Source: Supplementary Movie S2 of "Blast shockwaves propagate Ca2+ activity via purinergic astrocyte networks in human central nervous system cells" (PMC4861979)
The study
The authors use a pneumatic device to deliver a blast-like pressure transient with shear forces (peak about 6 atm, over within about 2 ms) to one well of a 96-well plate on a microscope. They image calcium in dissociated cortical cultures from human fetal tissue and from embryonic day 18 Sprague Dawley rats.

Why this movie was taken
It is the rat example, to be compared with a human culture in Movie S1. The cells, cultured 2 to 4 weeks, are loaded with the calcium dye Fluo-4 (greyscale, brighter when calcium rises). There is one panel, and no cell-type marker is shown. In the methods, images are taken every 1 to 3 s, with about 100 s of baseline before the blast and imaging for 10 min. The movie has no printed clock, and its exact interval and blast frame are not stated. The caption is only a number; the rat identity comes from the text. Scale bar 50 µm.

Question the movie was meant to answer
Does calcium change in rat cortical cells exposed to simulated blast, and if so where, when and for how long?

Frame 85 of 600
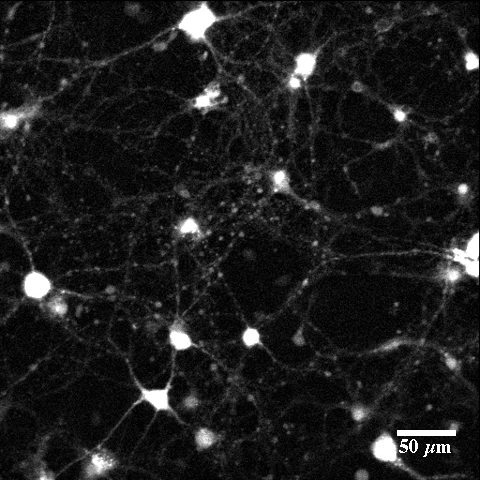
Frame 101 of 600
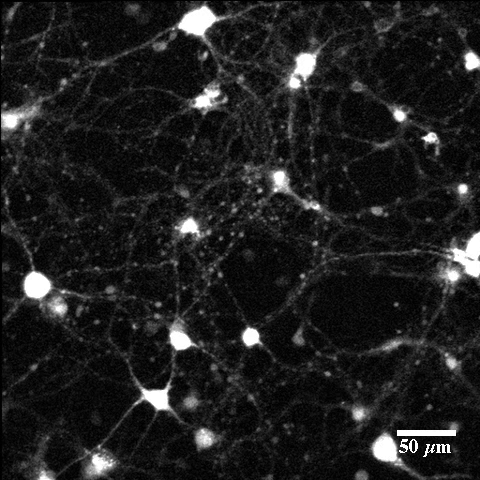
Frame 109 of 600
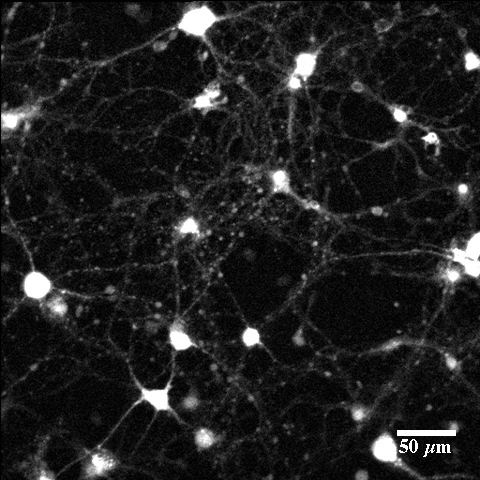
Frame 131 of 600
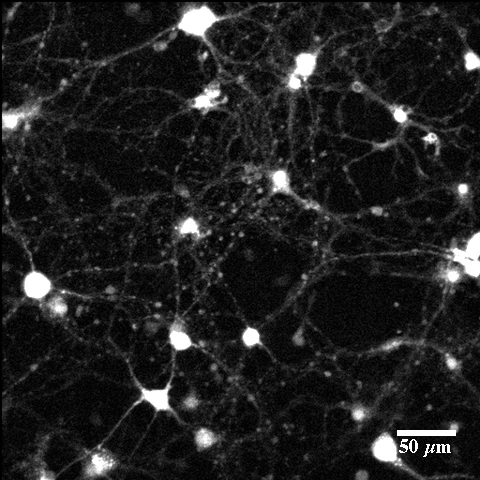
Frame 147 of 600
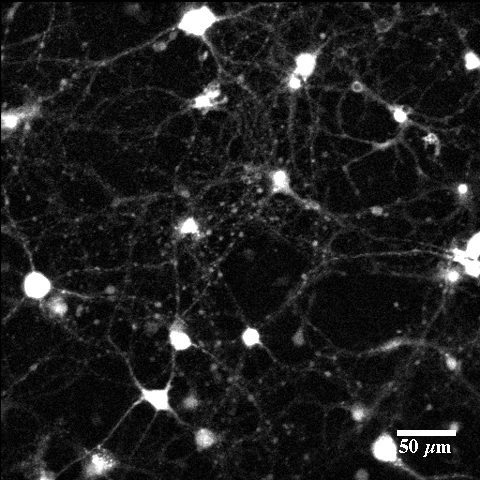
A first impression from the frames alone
Slow, ordered calcium spread whose response lengthens and weakens away from the origin. Seen: the hooked cell is at its peak first, then the process facing it, the soma (half-way near frame 107), the branched process (frames 109-113) and the ring-like body (near frame 119). The origin fades while the ring-like body is still climbing, and the later sites rise less and stay raised longer. Inference: using the scale bar, the path is roughly 75 µm in about 19 frames. Free diffusion from one point, scaled from the first leg, would probably take longer than this, yet the speed is below the astrocyte-wave range cited in the notes and the response broadens with distance. This fits weakly regenerative ER release or diffusion of IP3 or ATP with partial amplification better than action potentials.

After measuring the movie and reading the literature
Blast calcium starts in a process, fills cell
After the simulated blast, calcium in one branched rat brain cell jumped within about two seconds next to a small hooked body and then crept through the cell body into other branches over about 20 seconds; 3 of the 4 branched cells that could be followed in this single movie began in a process and spread this way, and the fourth did not.

The spread described by the first reader is real in the cell it named. The blast arrives at frames 99-100. The hooked body half-rises at frame 101, the process facing it at 102, the soma rims at 107-108, the broad process beyond at 114-118, and the ring-like body at 119-120, about 76 µm along the path. Frames are 1 s apart, so half-rise moves at about 4 µm/s and onset at about 9.6 µm/s. Rise time grows from 2 to 31 s. Sham times give 30 and 34 responding pixels against 4,072, and the field moves only 0.1 pixel.

Two parts of the wording do not hold. Size falls within 15 µm and then stays level from soma to ring, and duration is longest at the soma, not the far end. The timing map looks like one branching cell filling, not a relay, although no membrane or cell-type marker was imaged.

Of four branched responders that can be traced, three begin in a process at frame 101-102 and reach the soma side at 107-112; the fourth has no early focus. Half-time follows path length in the three (rho 0.80, 0.86, 0.86), but straight-line distance does nearly as well. The human movie is too slow to test this.

Mechanism is untested. In cell A, diffusion without release, driven by the measured process signal, reproduces the ring's arrival and size, so the claim that diffusion is too slow is not upheld there. A constant-shape front fits worse. But the fitted coefficient, 150-300 µm2/s, exceeds that of buffered calcium (established knowledge) and does not transfer: cell C's body rises 5 s later than predicted, and one soma rim in cell B 3 s later. Weak store release therefore stays open. Action potentials are much too fast; outside ATP is less likely, as most nearby unconnected structures stay dark.

The paper cites this movie for focal, minimally propagating rat responses and reports average rises under 2 s. Its Figs 1-7 show no timing within a cell. The nearest known result is in rat astrocytes under a fast shear pulse, where calcium starts at the strained edge and passes to the soma over seconds (PMC5864927). What remains new is the blast setting and the measured delays, from three cells in one well. Faster imaging with a cell marker, IP3-receptor block and zero external calcium would decide between diffusion and release.

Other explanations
1. Weakly regenerative store release (about 30%, overlaps the best explanation). For: onset fits linear better than squared (0.98 vs 0.88), size does not decline from soma to ring, and plain diffusion mispredicts cell C. Against: diffusion alone matches cell A; a constant-shape front, even with free amplitude per site, fits cell A worse (rmse 0.143 at 4 µm/s, a check, against 0.09-0.12; site sets differ slightly) and cannot give the 2-to-31 s broadening. The reader's argument that diffusion is too slow is not upheld for cell A, because the source stays high for about 50 s.

2. ATP diffusing outside from the hooked body (about 8%). For: source paper's purinergic block in human cells; straight-line distance also fits. Against: about 90% of nearby unconnected pixels silent, though they may lack receptors.

3. A gap-junction step, hook to process or soma to ring-like body (about 12% for at least one). The boundary is not visible. B and C show no hooked donor at their starting process.

4. Action potentials or synapses (<2%): 17-18 s delay over 76 µm.

5. Motion, focus or display artefact (<2%) for cell A: 0.1 px shift, sham nulls, graded delays. Many compact spots that step at 99-102 may be moved debris.

6. Dye leak from the hook (about 4%): arbor signal mostly returns by about frame 350.

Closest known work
Nearest: PMC5864927 (opened). Primary rat astrocytes, fast-rise (2 ms) fluid shear pulse: calcium starts at the upstream high-strain edge (peak ~4 s) and moves to the soma as a wave (~10 s). Same: rapid shear, local start, slow spread inside the cell. Left as new: the setting only, i.e. branched cells of unknown type in mixed culture under blast, with spread through the soma into other processes over ~76 µm and rise time growing from 2 to 31 s, in one cell.

PMC3387147 (opened): same device, human cells, spread between cells; suggests fine processes may be vulnerable.
PMC5640625 (opened): waves between cultured astrocytes, 22.6 and 9.3 µm/s; onset speed here is not below the slower value, against the reader's statement.
PMC11089000 (opened): astrocyte calcium moving from processes to soma over seconds in awake mice, not injury.
PMC4300085 (opened): model of abortive and propagating waves.
PMC5206744 (abstract only): shear-induced calcium entry in rat astrocytes.

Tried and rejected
All results that went against the reading:
- Fourth branched responder lacks a process-first pattern.
- 17 responding objects of at least 120 px were listed; most of the other 13 are compact spots, not traceable cells, and many step at 99-102.
- Diffusion values from cell A do not transfer cleanly to B and fail timing in C by 5 s.
- Buffered-calcium diffusion (D 10-50, no loss) puts the ring at frame 148-173, too late.
- Residual error 0.09-0.12 dF/F; best D changes about twofold with where the source is clamped. Models are 2D with a saturated soma.
- Path distance beats straight line slightly in A and C, ties in B; pooled over an earlier mask, straight line was slightly better (0.67 vs 0.64).
- Linear versus squared arrival fits not decisive.
- Branch tip (418,170) jumps with the field shift and is not used.
- Constant-shape travelling front fits worse than diffusion in cell A.
- M1 too slowly sampled to test.

